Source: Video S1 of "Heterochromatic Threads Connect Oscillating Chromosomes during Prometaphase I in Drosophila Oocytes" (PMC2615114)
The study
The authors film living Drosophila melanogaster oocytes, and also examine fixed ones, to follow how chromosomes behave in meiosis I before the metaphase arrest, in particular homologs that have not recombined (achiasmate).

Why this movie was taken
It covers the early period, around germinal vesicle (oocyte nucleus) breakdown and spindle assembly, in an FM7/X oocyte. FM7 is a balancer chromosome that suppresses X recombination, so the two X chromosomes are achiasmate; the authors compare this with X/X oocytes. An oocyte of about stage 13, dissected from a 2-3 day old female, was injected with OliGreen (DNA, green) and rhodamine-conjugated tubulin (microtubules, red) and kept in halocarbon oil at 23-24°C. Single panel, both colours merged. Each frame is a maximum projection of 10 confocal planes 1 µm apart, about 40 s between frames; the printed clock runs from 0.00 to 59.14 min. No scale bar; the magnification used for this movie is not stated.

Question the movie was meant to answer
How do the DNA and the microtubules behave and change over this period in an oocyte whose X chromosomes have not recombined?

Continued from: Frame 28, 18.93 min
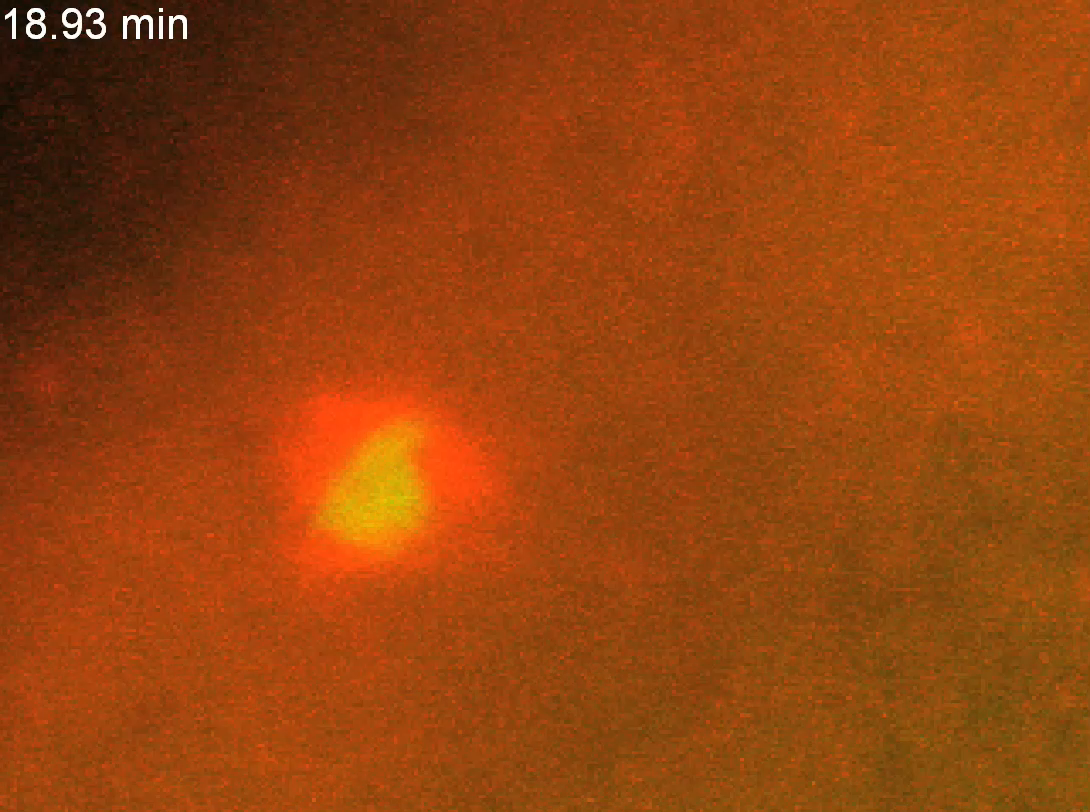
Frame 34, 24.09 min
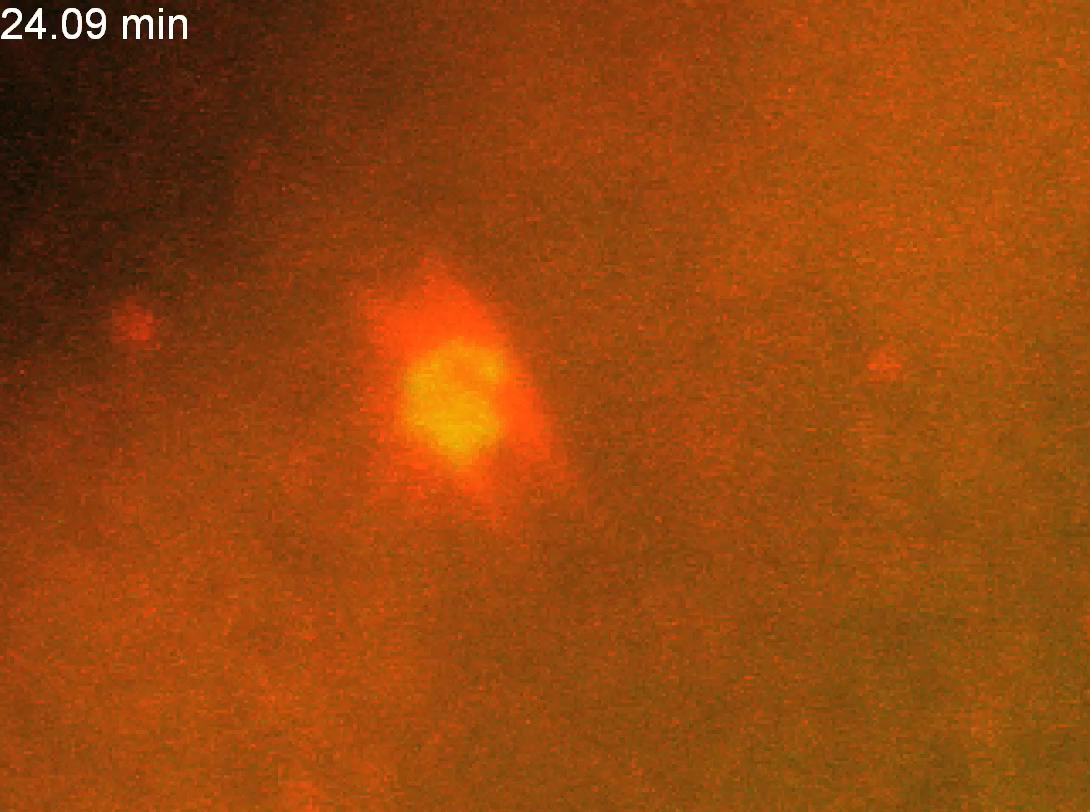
The microtubules are being bundled into a tapering but still multipolar spindle. The rounded tubulin cloud has sharpened by 20.58 min into about three pointed corners around the chromosomes. These corners shift from frame to frame until, by 24.09 min, the array is longer along one axis, with a broad, split end and two uneven points opposite. In these acentrosomal oocytes, motors such as Ncd are known to gather microtubule ends into poles; the changing corners fit bundles being captured and merged, although rotation could add to the lengthening.

The chromosome mass also changes shape. A blunt projection at 20.58 min lengthens into a curved arm by 21.98 min, then a notch opens between it and the main mass before it lies closer again at 24.09 min. Microtubule pulling on part of the karyosome probably contributes. The projection could be an achiasmate homolog, but it stays attached and cannot be identified. A tubulin focus near the margin moves similarly, so the spindle's overall inward travel is mostly shared drift.

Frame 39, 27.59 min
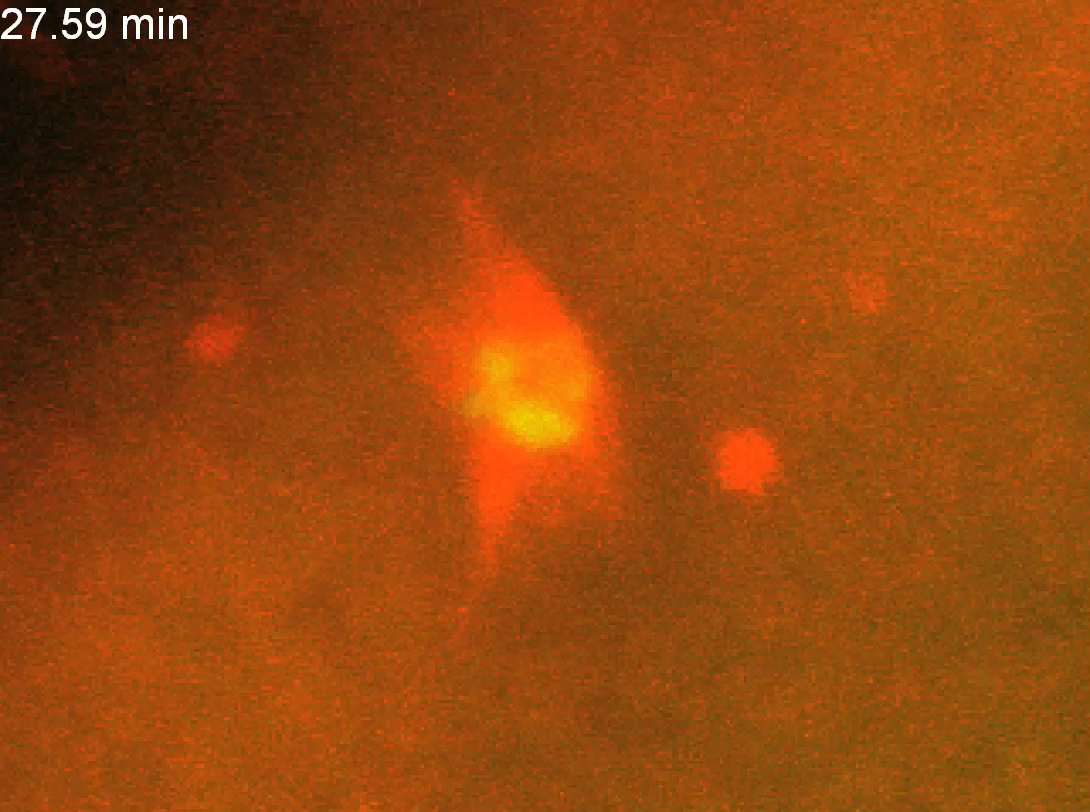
The microtubules are converging on two main poles, so the multipolar array is becoming a bipolar spindle, though not yet a clean one. One end sharpens into a long taper, and one of the two opposing points outgrows its neighbour. By 27.59 min the array is roughly 40% longer, with most of the gain after 26.19 min. A side spike, clear at 26.19-26.89 min, becomes blunter, and the weaker second point turns diffuse. This fits motors gathering stray bundles into the main axis, with sliding or microtubule growth lengthening it; tilt could contribute.

The karyosome is loosening. A dim gap opens within it, leaving a bright, compact lump toward one pole, a fainter curved part and a small side projection. Uneven microtubule forces probably spread the chromosomes, but the parts remain connected and no achiasmate X can be identified.

A separate tubulin focus without visible DNA appears at 25.49 min and becomes bright and round. It could be self-organised tubulin, or a body entering the imaged volume. The spindle's sideways travel again matches the margin focus, so it is mostly drift.

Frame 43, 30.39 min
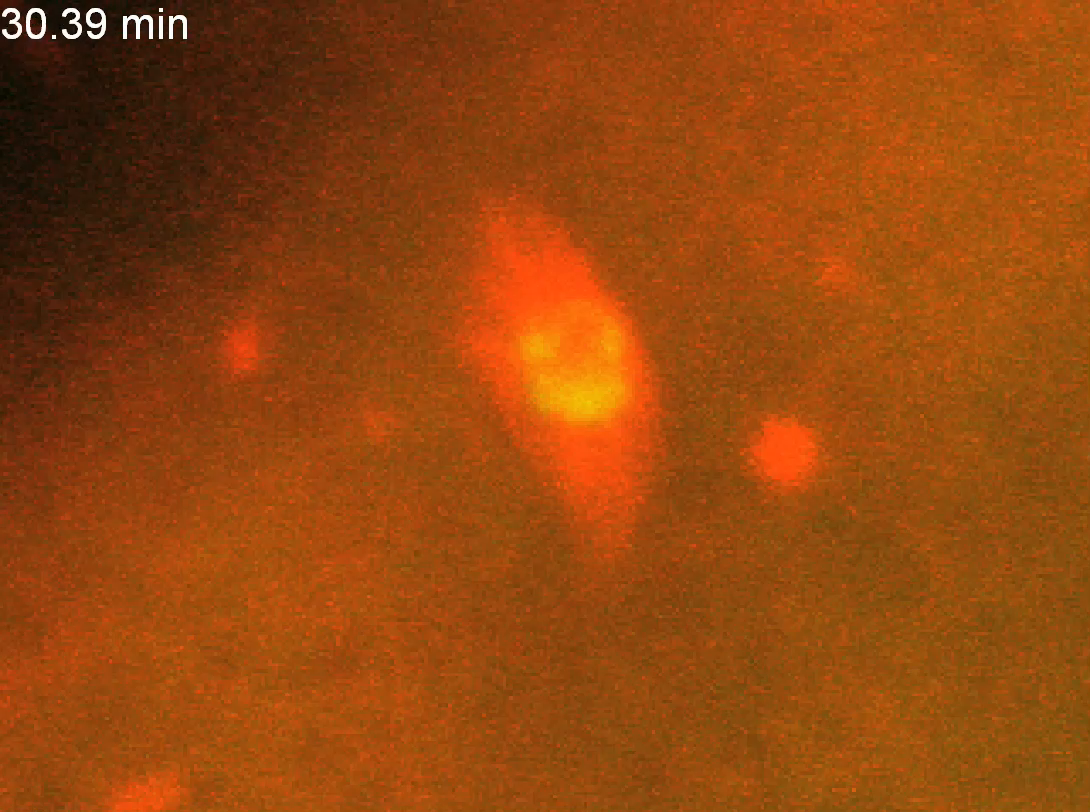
The spindle is resolving into a bipolar, fusiform array as its two competing points at one end become a single pole. The stronger point shortens by 28.99 min, the space between the two fills with tubulin, and one taper remains by 29.69 min. Relative to the chromosomes, this pole ends up nearer the formerly weaker point, so the spindle axis swings by about 10°. That fits motors and crosslinkers zipping bundles together, though rotation could contribute. A side spike reappears at 29.69 min and is only a low bulge by 30.39 min, so stray bundles are still being absorbed. Overall length barely changes, and the opposite pole becomes blunter, so elongation has paused while the array tidies.

The chromosomes settle into an open ring: a bright band toward the newly focused pole, with two fainter lobes beside a dim gap. The earlier side projection merges into the band. Uneven microtubule forces probably hold this open arrangement, but the parts remain connected and no achiasmate X can be identified.

The separate tubulin focus stays round and apart. It moves the same way as the chromosomes but only about 60% as far, and the margin focus less still, so drift explains part of the spindle's travel and local forces or uneven flow may explain the rest.

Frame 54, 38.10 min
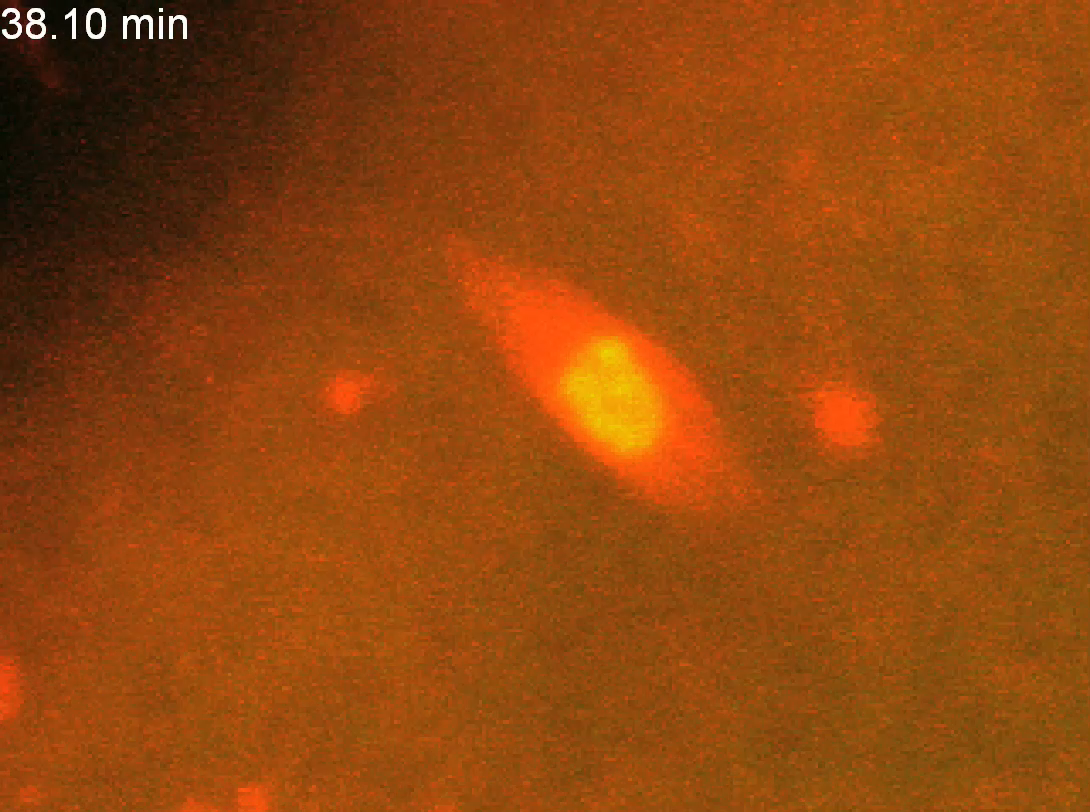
The spindle is now cleanly bipolar, and the chromosomes are drawing back together within it. A side spike on the margin-facing flank reappears at 31.79 min but is gone by 33.19 min, probably zipped into the main bundle. Overall length barely changes, so the oocyte is organising its microtubules rather than elongating the array. The margin-facing half was already the longer one and remains so, by roughly a quarter, though the faint tips make this approximate.

The spindle turns by roughly 25°, nearly all of it before 34.60 min, swinging one pole toward the oocyte margin. The line joining the two separate tubulin foci turns only about 8° the same way, so shared flow explains only part of this; uneven microtubule forces or tilt could explain the rest.

The open chromosome ring narrows to a notch, then a slit, and by 36.70-38.10 min is a compact oval with a small knob at one end. Balanced microtubule forces, cohesion and heterochromatic pairing could all favour this regrouping, although turning may hide a remaining gap. The earlier loosening was therefore apparently reversible, and no achiasmate homolog has visibly separated.

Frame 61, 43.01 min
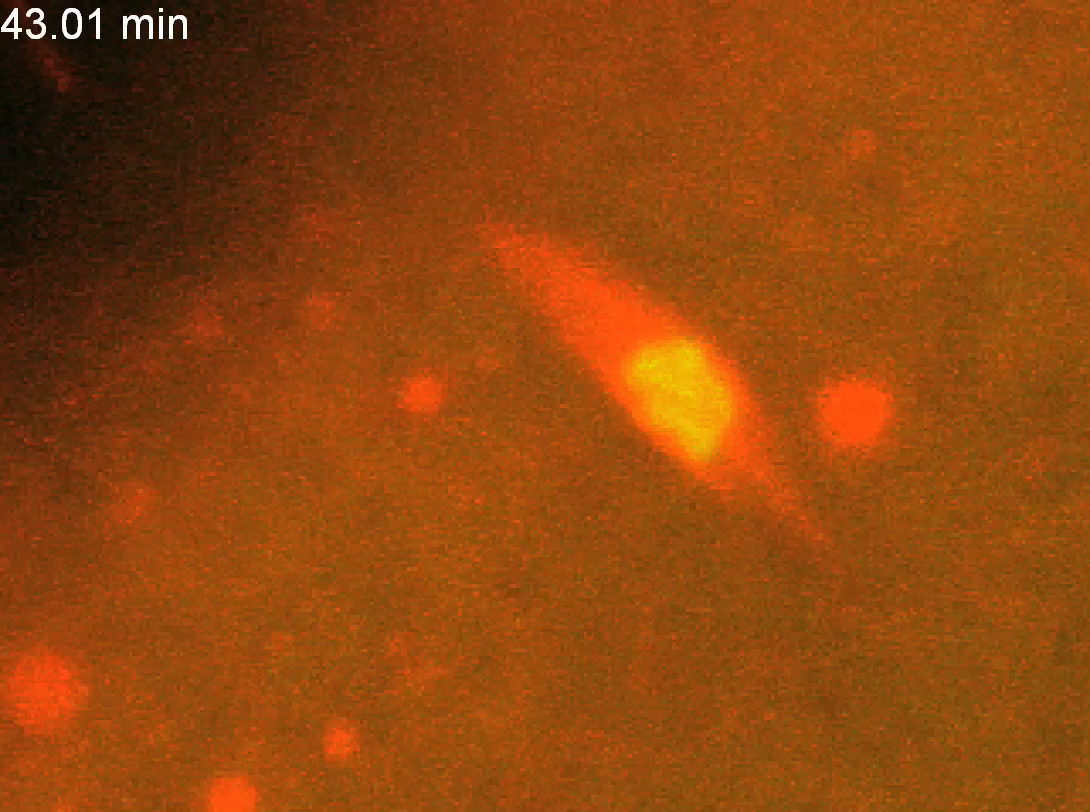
The spindle is maturing from a plump fusiform into a slightly longer, slimmer bipolar array, with chromosomes still together. Its visible length grows by roughly 10%, mostly in the margin-facing half, while it narrows by about as much around the DNA. The inward pole changes most in form: blunt at 38.10 min, it shows a taper beside a shorter side bundle by 40.20-42.31 min, then a single thin taper at 43.01 min. This fits continued bundling and pole focusing with microtubule sliding or growth, although less tilt could add apparent length. The axis barely turns, so the earlier swing has stopped.

The compact chromosome mass becomes angular, with a blunt extension toward the inward pole and a shallow flank notch. Uneven pulling could shape it, but the extension stays attached and no achiasmate X can be identified.

The spindle and margin-side tubulin focus shift inward together, while the inner focus moves little, so flow is not uniform. That focus enlarges slightly, and others become visible without DNA, suggesting tubulin accumulation or bodies entering the imaged volume.

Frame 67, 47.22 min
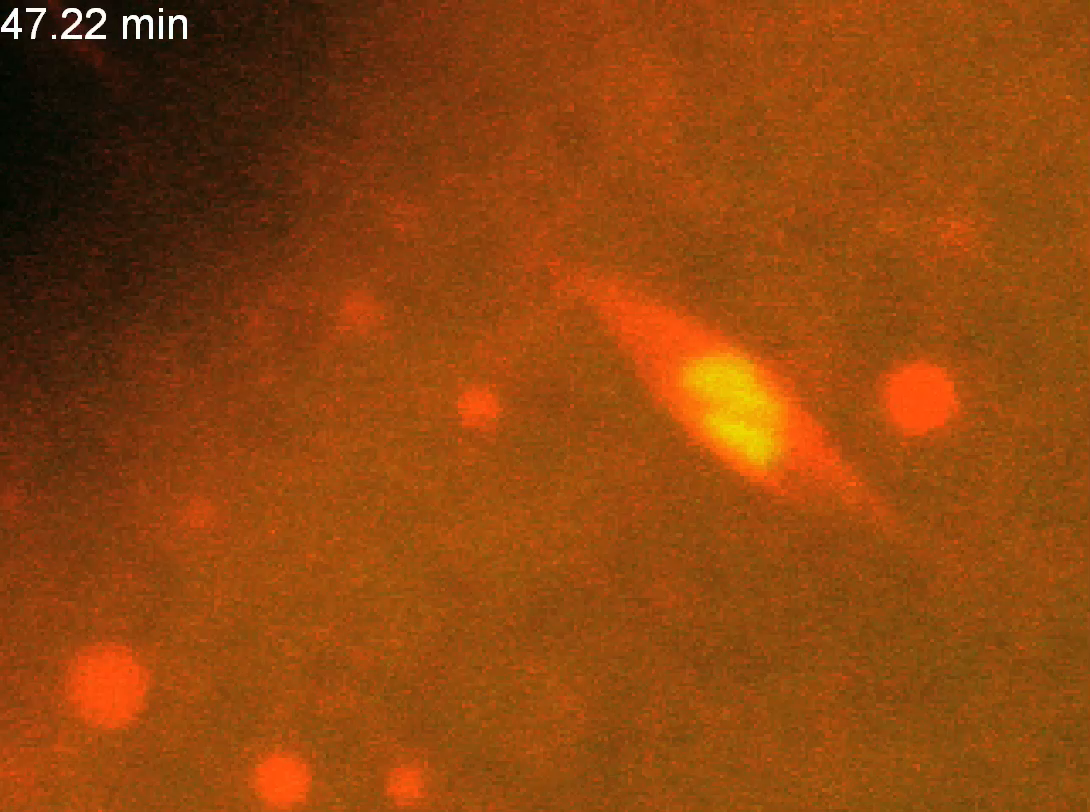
The spindle now holds a steadier bipolar form while the chromosomes begin to show internal partitioning. The mass lies along the spindle axis, and its shallow flank notch deepens by 45.12-46.52 min into an oblique slit between a lobe toward the margin-facing pole and another toward the inward pole. The lobes remain bridged on one side at 47.22 min. Opposing kinetochore-microtubule pull could be stretching homologs apart while chiasmata, cohesion or heterochromatic pairing hold them. Turning could also expose an existing groove, and neither lobe can be assigned to the achiasmate X pair.

The earlier elongation does not continue: visible spindle length stays the same within the uncertainty of its faint tips, and neither half changes by more than a few percent. The chromosomes therefore keep their off-centre place nearer the inward pole, and the partition is not accompanied by any clear shift of the whole mass along the spindle. A small flank bulge at 45.12-45.82 min disappears, probably a stray bundle being absorbed, and the inward end tapers again by 47.22 min. Spindle and tubulin foci travel together, indicating shared drift.

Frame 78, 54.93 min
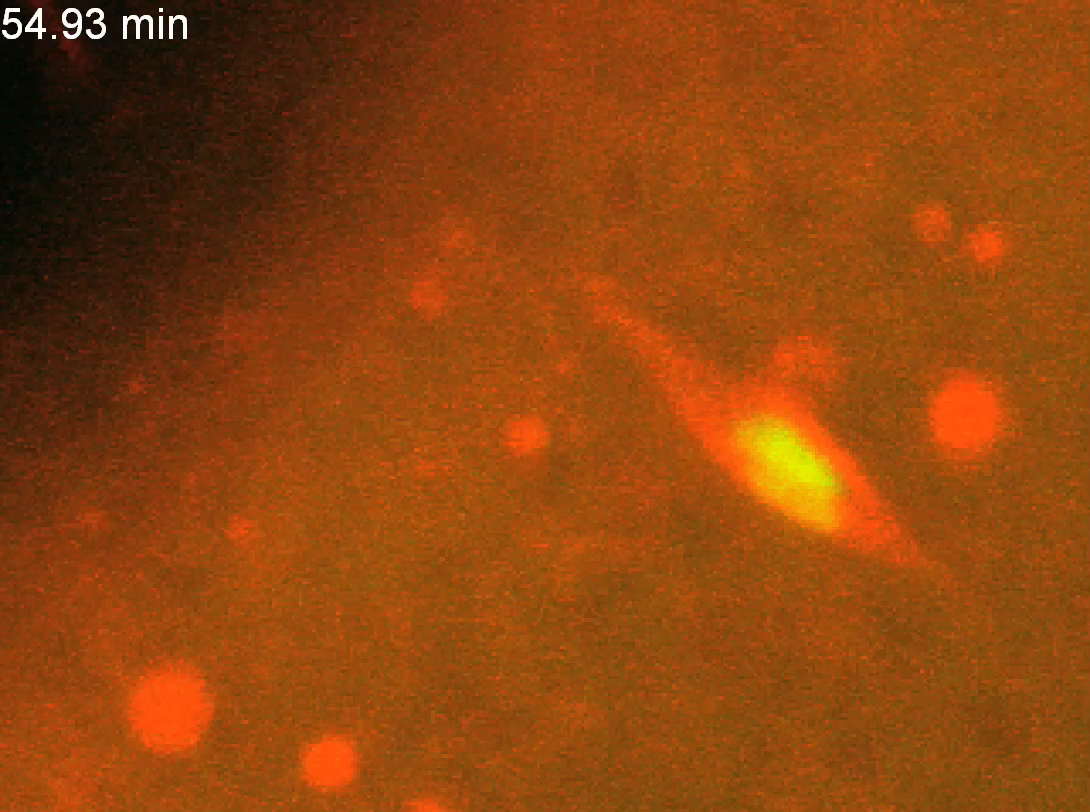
The chromosomes regroup inside a persistently bipolar spindle, so the earlier partition did not progress to separation. The slit between the lobes largely closes by 48.62 min; a shallow notch at 50.02 min then fades, and by 54.93 min the mass is a slimmer oval along the spindle axis. Heterochromatic pairing, chiasmata or cohesion could resist the pull and restore contact, though turning may hide a gap. OliGreen brightens along one flank, perhaps from tighter packing or overlap in projection. No achiasmate X is visibly separate.

The microtubules still remodel. The margin-facing half splits into two bundles around a dim gap at 51.42-52.12 min, then becomes one long, thin taper, probably by crosslinking. The spindle axis barely changes and total length rises only slightly, but the margin-facing half ends about a fifth longer and the inward half a little shorter, so the chromosomes sit closer to the inward pole than before. Small tubulin spots at 53.53 min become a cloud beside the chromosomes by 54.93 min, either stray microtubules or a body entering the imaged volume.

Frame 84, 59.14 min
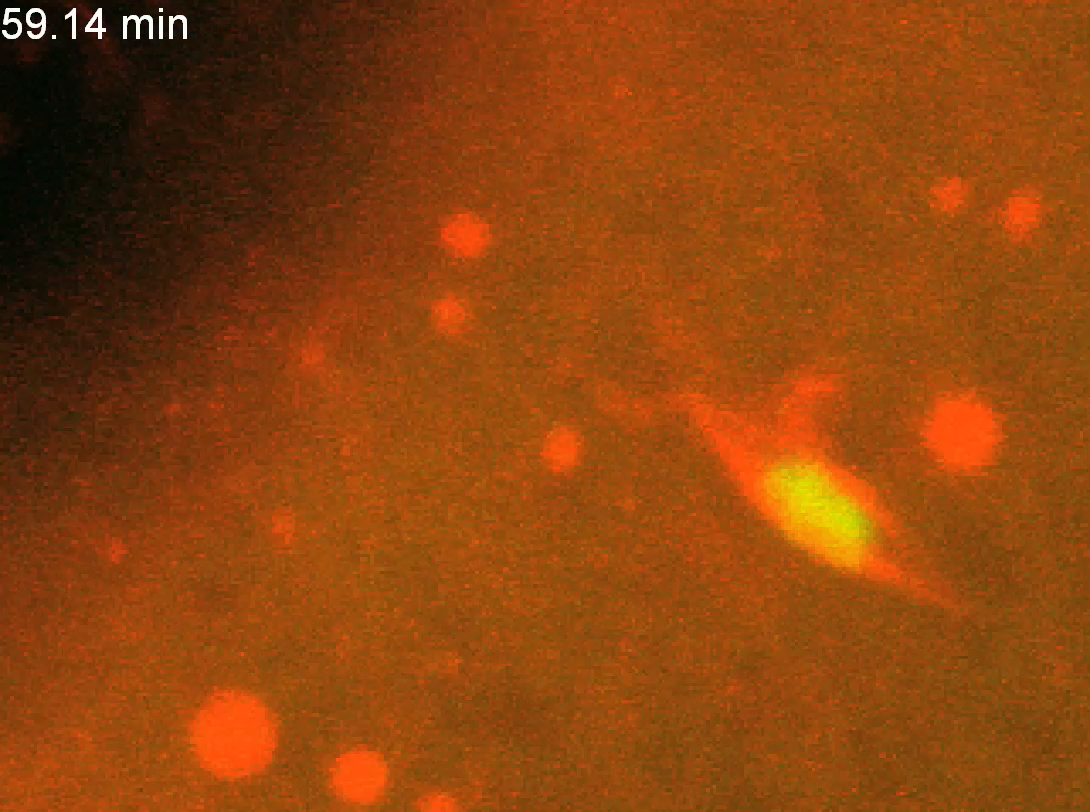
The spindle keeps remodelling around a stable chromosome mass, and its bipolar form is still not fixed. The tubulin cloud beside the chromosomes joins the spindle flank from 55.63 min and narrows into a slanting branch by 57.74-59.14 min. This favours stray microtubules over the unrelated body I had allowed for earlier. The branch is probably a bundle nucleated near chromatin or splayed from the main array, and it has not been zipped in.

The margin-facing half shortens by roughly a third, leaving faint wisps beyond its tip, while the inward half keeps its length but thins. Loss of crosslinking or microtubule depolymerisation could fray that pole, though tilt out of the imaged volume could also hide it. The chromosomes consequently lie nearer mid-spindle.

They remain a smooth oval with no reopened slit. Over the whole movie, the chromosomes loosen and regroup as the spindle forms, but no achiasmate X visibly separates. Heterochromatic pairing could hold the X pair, although this projection cannot show individual homologs.

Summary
Drosophila oocytes build a meiotic spindle without centrosomes: microtubules gather around chromatin, and motors and crosslinkers bundle them into two poles. Here the karyosome starts compact inside a tubulin-poor nucleus. Tubulin seeps in without a pause from the start, fastest at about 7-10 min, levels off by about 11 min and matches the cytoplasm by 13-15 min, as the envelope fails. The karyosome moves and turns, probably carried by flow. At 17.5 min microtubules gather on one side of the chromosomes, and by 18.9 min they surround most of the mass. A multipolar array forms by 20.6 min, elongates by 27.6 min, becomes fusiform around 30 min and is cleanly bipolar by 38 min. Meanwhile the chromosomes deform, open into a ring (27-30 min) and regroup by 38 min. The spindle slims and lengthens slightly until 43 min. A slit divides the chromosome mass at 45-47 min and largely closes by 48.6 min. At 59 min the chromosomes form one elongated oval, while a side branch persists and the margin-facing pole looks frayed.

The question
The movie answers the question partly. It clearly shows the order of events: tubulin entry (0-11 min), a wait of about six minutes, microtubule gathering at the chromosomes (17.5-18.9 min), multipolar organisation (20.6-24.1 min) and bipolarity (30-38 min). The DNA changes from a compact karyosome to an open, connected arrangement (27-30 min) and then regroups (38.1 min); its later partition (45-47 min) also reverses, leaving an elongated mass at 59.14 min. No achiasmate X visibly moves off alone. However, OliGreen does not identify chromosomes, and a projection can hide gaps, so X pairing or separation remains unresolved. The authors' X/X movie runs through the same order: tubulin fills the nucleus, microtubules start on one side of the DNA, the array becomes bipolar, and the chromosomes grow lobes and then compact. Its OliGreen signal looks too saturated to show internal gaps, so the ring seen here cannot be assigned to FM7.

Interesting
First, round tubulin-rich bodies without DNA are visible from about 12.6 min at the edge of the imaged area and from about 16 min near the oocyte margin; by 59 min they are larger and more numerous. Similar bodies are present from the first frame of the X/X movie, so they do not depend on FM7. They could be tubulin condensates, self-organised microtubules or vesicles holding rhodamine; I am confident they appear, but unsure of their nature. Photobleaching recovery, colchicine, GFP-tubulin and a dye-only injection would separate these.

Second, tubulin in the nuclear territory reaches its plateau about six minutes before any gathers at the chromosomes, then gathers within about 1.5 min. The X/X oocyte also waits about five minutes at high nuclear tubulin. Tubulin supply alone therefore probably does not set the start; local activation might. In other work the chromosomal passenger complex lies outside the nucleus in prophase and needs HP1 on the chromosomes to start assembly [PMC13174702]. I am moderately confident. Imaging a fluorescent dextran with a chromosomal passenger reporter, then inhibiting Aurora B, would test this.

Third, a tubulin cloud beside the chromosomes at 54.9 min becomes a flank branch while the margin-facing half shortens. Crosslinking could be weakening, but tilt or light damage could explain it; confidence is low. Deeper stacks, lower light doses and labelled Ncd or another pole protein would help.

